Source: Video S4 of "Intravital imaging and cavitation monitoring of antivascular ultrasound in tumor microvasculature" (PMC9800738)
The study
The authors combine an ultrasound transmitter and receiver with a dorsal skinfold window chamber in living, anaesthetised nude mice, and use multiphoton microscopy to watch small blood vessels while injected microbubbles are driven by focused ultrasound at 1, 2 or 3 MPa.

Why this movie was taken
It is an example time scan of tumour tissue treated at 2 MPa. Mice received human FaDu-GFP squamous carcinoma cells in the window 7-9 days earlier. Red is 2 MDa TMR-dextran injected into the blood; red blood cells appear as dark voids in it. GFP tumour cells, where in view, are green. Single optical plane, chosen 30-75 µm deep, about 1.08 s per frame, about 5 min by the printed clock. Definity microbubbles were injected, and ultrasound started 10 s after that injection: 5 ms bursts at about 1 MHz, one every 10 s for 3 min. The exact start on the printed clock is not stated. Scale bar 100 µm; field about 509 µm wide.

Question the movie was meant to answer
What, if anything, happens to the vessels, their blood flow and the dye during and after sonication, when, and where?

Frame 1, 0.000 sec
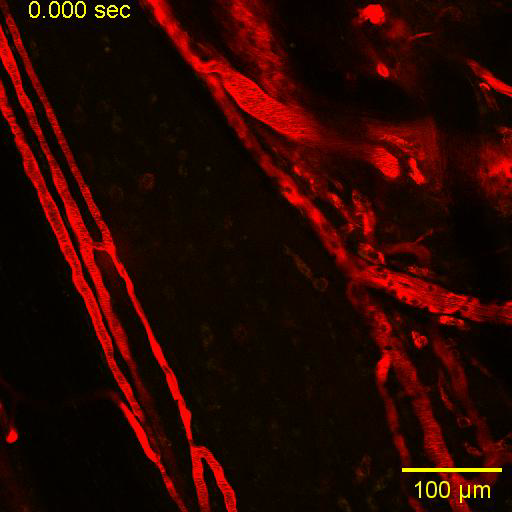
This is a perfused microvascular bed in a living mouse, where endothelial tubes carry plasma and red cells through tumour-bearing skinfold tissue. The 2 MDa dextran is too large to cross an intact endothelium readily, so it marks plasma, and its escape would report a breached wall. Ultrasound makes circulating microbubbles expand and collapse, loading the vessel wall from inside; the experiment asks whether that makes vessels leak, constrict or stop flowing.

At clock zero the vessels are open and filled. On one side, capillaries roughly 8-12 µm wide run in parallel, joined by a short cross-connection and branching further along, a layout typical of striated muscle, so this is probably the skinfold's thin muscle layer. Wider vessels, some about 25-30 µm across, run through the opposite side. Fine dark streaks across many lumens fit red cells moving during the scan, suggesting flow, though one frame cannot give its speed or direction.

Most dye is sharply confined, leaving the tissue between dark. The exceptions are a very faint haze at the capillary cross-connection and diffuse signal around the wider vessels, which could be slight leakage or out-of-focus vessels. Dye-bearing cells beside those wider vessels are possibly macrophages that took up dextran. No clear GFP tumour mass is in view.

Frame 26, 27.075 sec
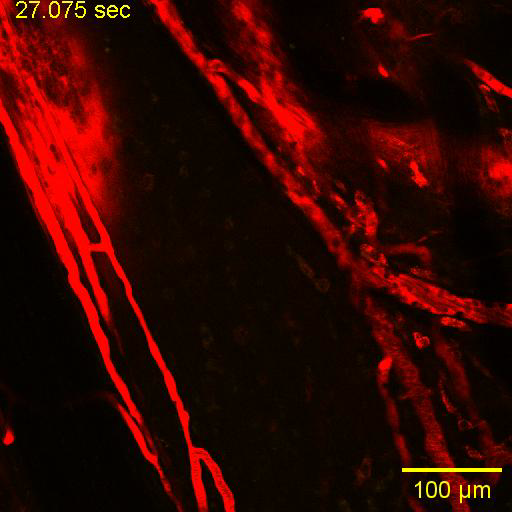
The capillary walls on the muscle-like side have failed. Every lumen is sharply bounded at 13.0 s; one scan later, at 14.1 s, dextran floods the tissue around their upper stretch at two neighbouring spots, and the flood grows until about 18 s. So abrupt an escape of a 2 MDa tracer fits cavitation tearing or prising open the endothelium better than gradual loosening of junctions, probably at an early burst. The dye edge then advances only about another 10-15 µm by 27 s, flowing around dark cell-sized voids that could be escaped red cells or resident cells.

Red-cell flow stops after the breach. Red-cell shadows flicker in the capillaries below it until about 20 s, then vanish, leaving smooth, evenly bright lumens that probably hold plasma without moving red cells. The exact tear is not resolved.

Across the tissue, one wide vessel narrows within about 2 s of the breach: near its inlet the lumen falls from about 28 to 13 µm as one wall pulls in, leaving a thin strand and a streaky patch of dye beyond. Neighbouring vessels keep their outlines, so a reactive constriction is likelier than movement out of plane, though leakage into the streaky patch remains possible. Other wide vessels still show red-cell shadows, so the capillary injury is local.

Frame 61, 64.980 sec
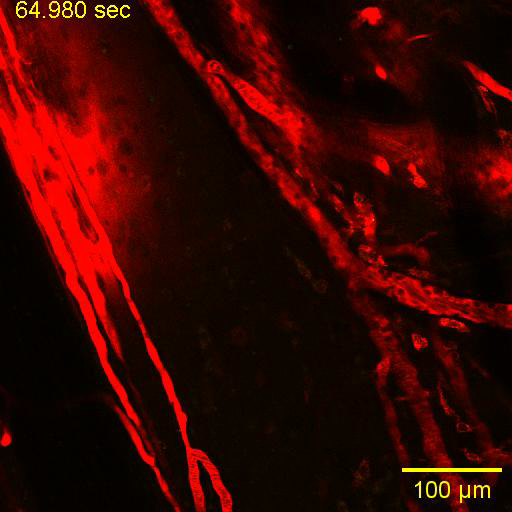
The injured capillary bed keeps leaking, then breaches again. From 27 to about 58 s, dextran seeps roughly 25 µm further into the tissue, with a fainter haze beyond, probably carried by plasma still leaving the torn wall, since so large a tracer diffuses slowly. As it advances it outlines round, stationary voids about 10 µm across, which favours resident cells over escaped red cells there.

In the scan at 63 s, dye starts to fill the space around the capillary cross-connection, which had stayed sharply bounded until 62 s. That suddenness suggests a new cavitation tear, although faster spill from the first site is possible. The capillary leading from there to the fork stays smooth, but fine striping in the fork itself shows that red cells still move in it, so flow loss was incomplete.

The wide branch across the tissue only partly recovers. It re-expands from about 13 to 19-23 µm by 40-62 s and carries red-cell shadows again, short of its original 28 µm. At 65 s, just after the cross-connection leak, it begins to narrow a second time. Narrowing that follows each capillary breach within seconds fits a reactive vessel better than chance drift out of plane, with flow or ultrasound as possible triggers.

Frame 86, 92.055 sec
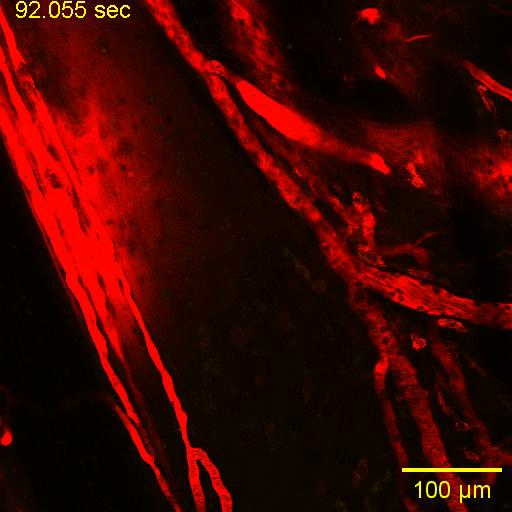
The wide branch stays constricted for about 20 s and then fills with plasma. Its inlet lumen remains only about 10-13 µm wide from 68 to 84 s, dim and with few clear streaks. By 88 s the part farther from the inlet brightens and shows separate red-cell shadows while the inlet is still narrow. At 92 s the lumen is about 20 µm wide, smooth, very bright and sharply edged, so the dextran is inside the vessel rather than leaked around it. The narrow, dim inlet probably admits plasma but few red cells; filling from the far end, or stalled flow with the cells cleared, would also fit. The repeated narrowing favours a reactive vessel over a focal shift, since neighbouring vessels keep their outlines and red-cell shadows. The branch tapers into one bright body I had grouped with possible macrophages, so that body may be part of the vessel.

The injured capillaries keep leaking without another obvious burst: haze spreads gradually outward and below the cross-connection. The lower fork remains striped, consistent with red cells still passing there, while the capillary between fork and cross-connection stays smooth.

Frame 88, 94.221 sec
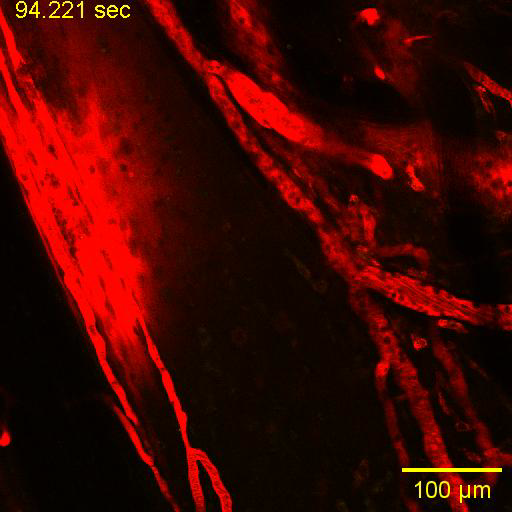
The injured capillary bed breaches again, and red cells probably now leave with the plasma. Within two scans, 93 and 94 s, dense dextran pushes about 10-15 µm outward and some 40 µm along the tissue between the parallel capillaries, far faster than the preceding seepage. That suggests a fresh cavitation tear or the sudden widening of an old one. The sudden leaks at about 14, 63 and 93 s are separated by close to whole multiples of 10 s, which suits the burst schedule, though the burst times are not marked. Clustered dark voids about 5-6 µm across, the size of mouse red cells, appear within the flooded zone, suggesting haemorrhage. Dark breaks also appear in the smooth capillary above the fork, so red cells are moving there again for the first time since the first breach.

The wide branch reopens in the same two scans: its inlet widens from about 20 to 28 µm and its middle to about 33 µm, slightly wider than before the first breach, and speckled red-cell shadows return. Constriction has given way to mild dilation, and the intact outline shows no new leak there. The shared timing suggests that one burst acted on both sides of the tissue.

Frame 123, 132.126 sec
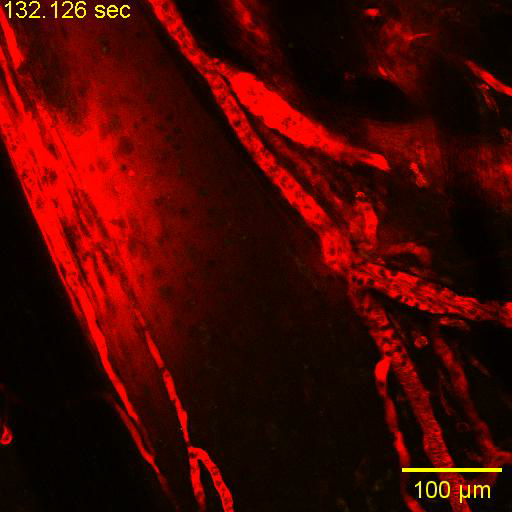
The injured capillary bed now leaks by spread rather than fresh bursts. No abrupt breach appears, although the 10 s schedule may still have been running. Dextran advances as a smooth, fading haze, its mid-brightness edge moving roughly 15-25 µm further toward the wide vessels, while the dense pool between the capillaries thins. That is fast for diffusion of so large a tracer, so pressure-driven plasma flow through the interstitium probably helps. Round voids about 10 µm across stay in place as dye surrounds them, again fitting resident cells. The clustered small voids of the last breach have merged into a dark, dye-free strip about 25 µm long between the capillaries, possibly packed red cells. Plasma gaps between dark breaks above the fork show that red cells still enter this bed, becoming fewer and slower after about 120 s.

At the main junction of the wide vessels, a faint haze grows from about 105-110 s, gradually and without a step, so a small leak there is probably beginning. Another faint haze has appeared beyond the wide vessels since about 93-99 s. In the junction and the lower downstream vessel, round dark voids become prominent and several hold their position for many seconds, which fits lodged leukocytes better than passing red cells. The previously unstable branch stays open.

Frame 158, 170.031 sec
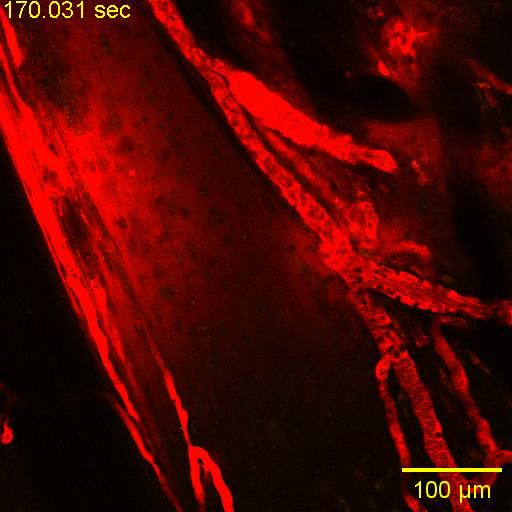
The injured bed now seems to clot and stall. The dark strip between the upper capillaries enlarges quickly from about 135 s into a dye-excluding body roughly 50 µm long and 20 µm wide by 170 s. A clot of packed blood cells is the likeliest reading; other work on ultrasound-driven bubbles also reports dark, static regions interpreted as clots (PMC10945333). Below it, the last dark breaks and a plasma front creep from the fork toward the torn cross-connection at only about 3 µm/s, so blood is still drawn toward the injury. The fork loses its red-cell breaks abruptly between 144 and 146 s and stays smooth, from stalled flow or because few red cells reach it. By 165-170 s the first trace of haze touches its outer side.

Beyond the wide vessels a third leak opens abruptly: between 167 and 170 s dextran brightens there within three scans, outlining many small voids. The speed fits a breach and rules out slow uptake by macrophages. The main junction, by contrast, leaks progressively, its cuff brightening without a step.

In the vessel leaving this junction, dark round notches hold their places along the wall while red-cell streaks run through the core, probably leukocytes adhering in a venule that still flows. The once-unstable branch clears, then regains fine streaks at its far end by 170 s, suggesting red cells re-enter.

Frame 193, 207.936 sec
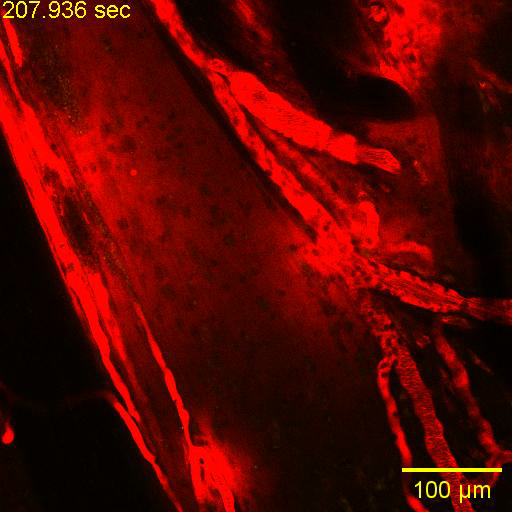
The injured vessels gain a fast-growing leak at the capillary fork. The trace of haze on its outer side is plain by 173 s, then brightens steadily for about 25 s and reaches roughly 25-30 µm from the vessel by 208 s. Dextran leaving there means the fork still receives plasma under pressure, which favours slow, red-cell-poor filling over complete stasis. Progressive seepage without a single-scan jump fits a small tear that opens or widens.

The main junction is now clearly its own source: dextran is densest at its wall and fades some 50-70 µm into the tissue. Upstream, the parent vessel fills with smooth plasma and shows few red-cell shadows by about 200 s. Downstream, the lumen becomes dimmer with crowded dark voids, possibly because plasma escapes and leaves cells concentrated, though slower flow or a focal shift could contribute.

The third leak, beyond the wide vessels, spreads to well over twice its area, flowing around small voids that could be escaped red cells or resident cells. The dark body between the upper capillaries keeps its place and sharpens while dye persists around it, as expected of a clot that excludes plasma.

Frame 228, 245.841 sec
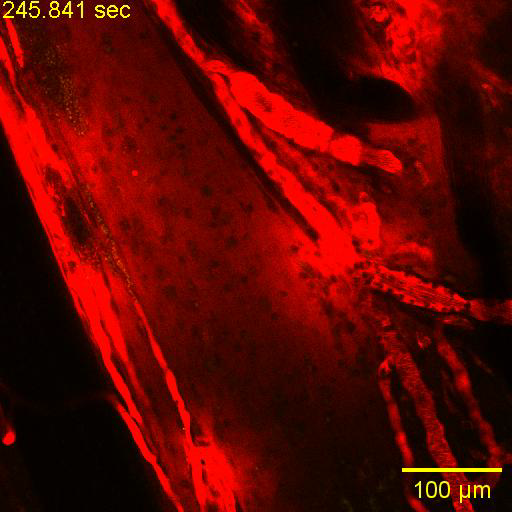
The torn vessels keep leaking, but no new abrupt breach appears. If sonication began early in the recording, the 3 min treatment is now over, so continued escape would reflect wall damage that has not sealed rather than fresh cavitation. Dextran from the main junction spreads roughly another 20-40 µm into the tissue as a smooth gradient, while the haze beside the capillary fork broadens and softens.

The junction itself loses its red-cell shadows by about 227 s and becomes uniformly bright, joining the plasma-filled parent vessel. Plasma probably still feeds the leak while few red cells enter. Beyond it, the lower downstream vessel dims and narrows near the junction, fitting reduced filling, constriction or compression by leaked fluid, although a focal shift could contribute. Its fine striping persists, so some red cells probably still move.

In the neighbouring outflow vessel, round notches now line both walls more clearly around a streaked core. This strengthens the reading of leukocytes adhering in a flowing venule, though no leukocyte label confirms it.

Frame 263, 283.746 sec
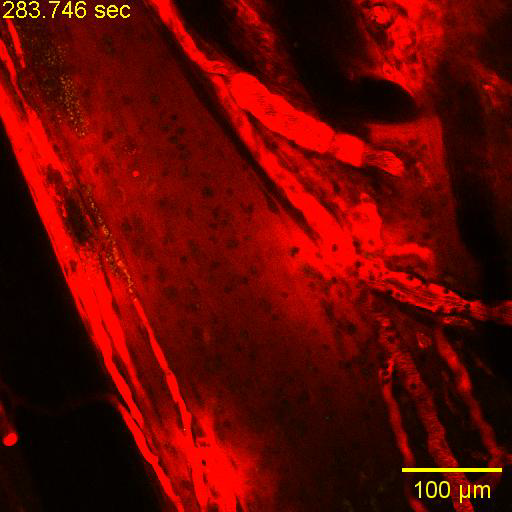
The vessel walls stay leaky, with no new abrupt breach, so the damage outlasts the probable end of sonication. Beside the capillary fork the dense dextran pool creeps outward by roughly 10-20 µm, and haze on the fork's inner side strengthens steadily. The fork therefore probably still receives plasma. In the capillary above it, a single dark gap appears by about 265 s and holds its place for about 10 s, so a red cell or small clump there is nearly arrested. Plasma still leaks below it, which points to very slow flow with few red cells rather than normal perfusion.

At the main junction, where the surrounding haze has levelled off, a short side vessel that was a dim arc brightens from about 252-264 s, probably filling with dextran-rich plasma, though dye leaking around it would look similar. Round voids about 8-10 µm across now stand out in the junction, which had looked uniformly bright, and in the lower downstream vessel. Their size fits leukocytes lodging at injured endothelium better than single red cells, though clumped red cells or small thrombi are possible. The neighbouring venule keeps its notched walls and streaked core, so it probably still flows.

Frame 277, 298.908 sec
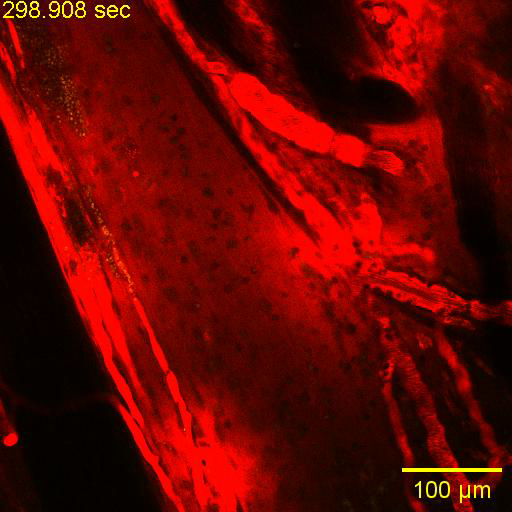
The injured bed is settling unevenly: over these 15 s no vessel visibly gains a new leak, constricts or reopens, but the existing leaks differ. Around the main junction the dextran cloud has stopped brightening, so escape there roughly balances spread, or has slowed through partial sealing, lower driving pressure or fluid building up in the tissue. Beside the capillary fork dye still creeps outward by about 5 µm and keeps brightening on the inner side, so that wall has not sealed. Dye persists outside the vessels, with no sign of rapid clearance, and the dye-excluding body between the upper capillaries stays in place, as a lasting clot would.

A round void in the main junction holds its place scan after scan, which supports a lodged cell, probably a leukocyte, over a passing red cell, though locally stalled blood would also hold cells still. The neighbouring venule keeps notched walls around a finely streaked core, and the lower downstream vessel stays striped, so both probably still carry red cells. The once-unstable branch remains open and plasma-rich, with intermittent streaks. The lasting outcome is therefore patchy leakage, local clotting and uneven red-cell delivery, without complete vascular shutdown in this plane.

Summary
Endothelial tubes carry plasma and red cells through this tissue and normally retain 2 MDa dextran; microbubble cavitation probably breaks that barrier from inside. At 0 s lumens were mostly sharply bounded and red-cell shadows suggested flow. The upper parallel capillaries breached abruptly at 14 s, the cross-connection region at 63 s, and the bed again at 93-94 s, probably with haemorrhage. Between bursts, plasma spread slowly through the interstitium. A wide branch narrowed within seconds of the first two breaches (about 28 to 13 µm, then to 10-13 µm) and dilated slightly beyond its starting width at the third. A dye-excluding body, probably a clot, formed between the torn capillaries and reached about 50 by 20 µm by 170 s; blood below it crept toward the injury at about 3 µm/s and red-cell flow then failed. The main junction leaked gradually from about 105-110 s, a site beyond the wide vessels abruptly at 167-170 s, and the capillary fork from 165-173 s. By 299 s the junction cloud had levelled off while the fork still leaked. Red cells were redistributed: injured segments held mostly plasma, while other vessels kept streaks consistent with flow. Widespread shutdown did not occur in this plane.

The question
The movie answers this largely. Leakage is patchy and partly step-like: capillaries still sharp at 13 s are flooded a second later, and the junction, fork and far site leak later. Dye remains outside vessels at 299 s and the fork still leaks, probably after sonication, so damage outlasts treatment. Vessel calibre and flow also change: constriction then dilation in the wide branch, probable clotting and stalled red cells in the torn bed, and a notched venule that stays streaked. The three sharpest events are separated by near-multiples of 10 s, as the burst schedule would predict, but unmarked bursts prevent assigning each to a pulse. One plane cannot fully exclude focal shift. There is no untreated control here, and no clear GFP tumour mass, so tumour specificity is untested.

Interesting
First, leaked dextran spreads far toward the wide vessels but barely crosses the capillaries' opposite flank, which stays dark at 299 s. A fascial sheet or tightly packed muscle may block it (moderately sure). Second-harmonic collagen imaging with z-stacks would test this.

Second, one venule carries round wall notches around a streaked core. They are present from 0 s and hold their positions, so leukocyte adhesion probably predates ultrasound (perhaps from surgery or tumour inflammation); further lodged cells become prominent in the junction and lower vessel from about 115 s. I am moderately sure they are leukocytes, less sure that ultrasound adds more. Ly6G or CD45 labelling, with sham sonication and P-selectin blockade, would test it.

Third, fine rows of granular signal emerge in the GFP detection channel at the sites of the earliest breaches, faintly from about 130-160 s at the uppermost one and about 190-200 s beside the probable clot, and strengthen steadily to 299 s. They could be autofluorescence from stressed muscle, damaged cells or laser injury (low confidence). Spectral imaging, a viability dye and laser-only controls would separate these.

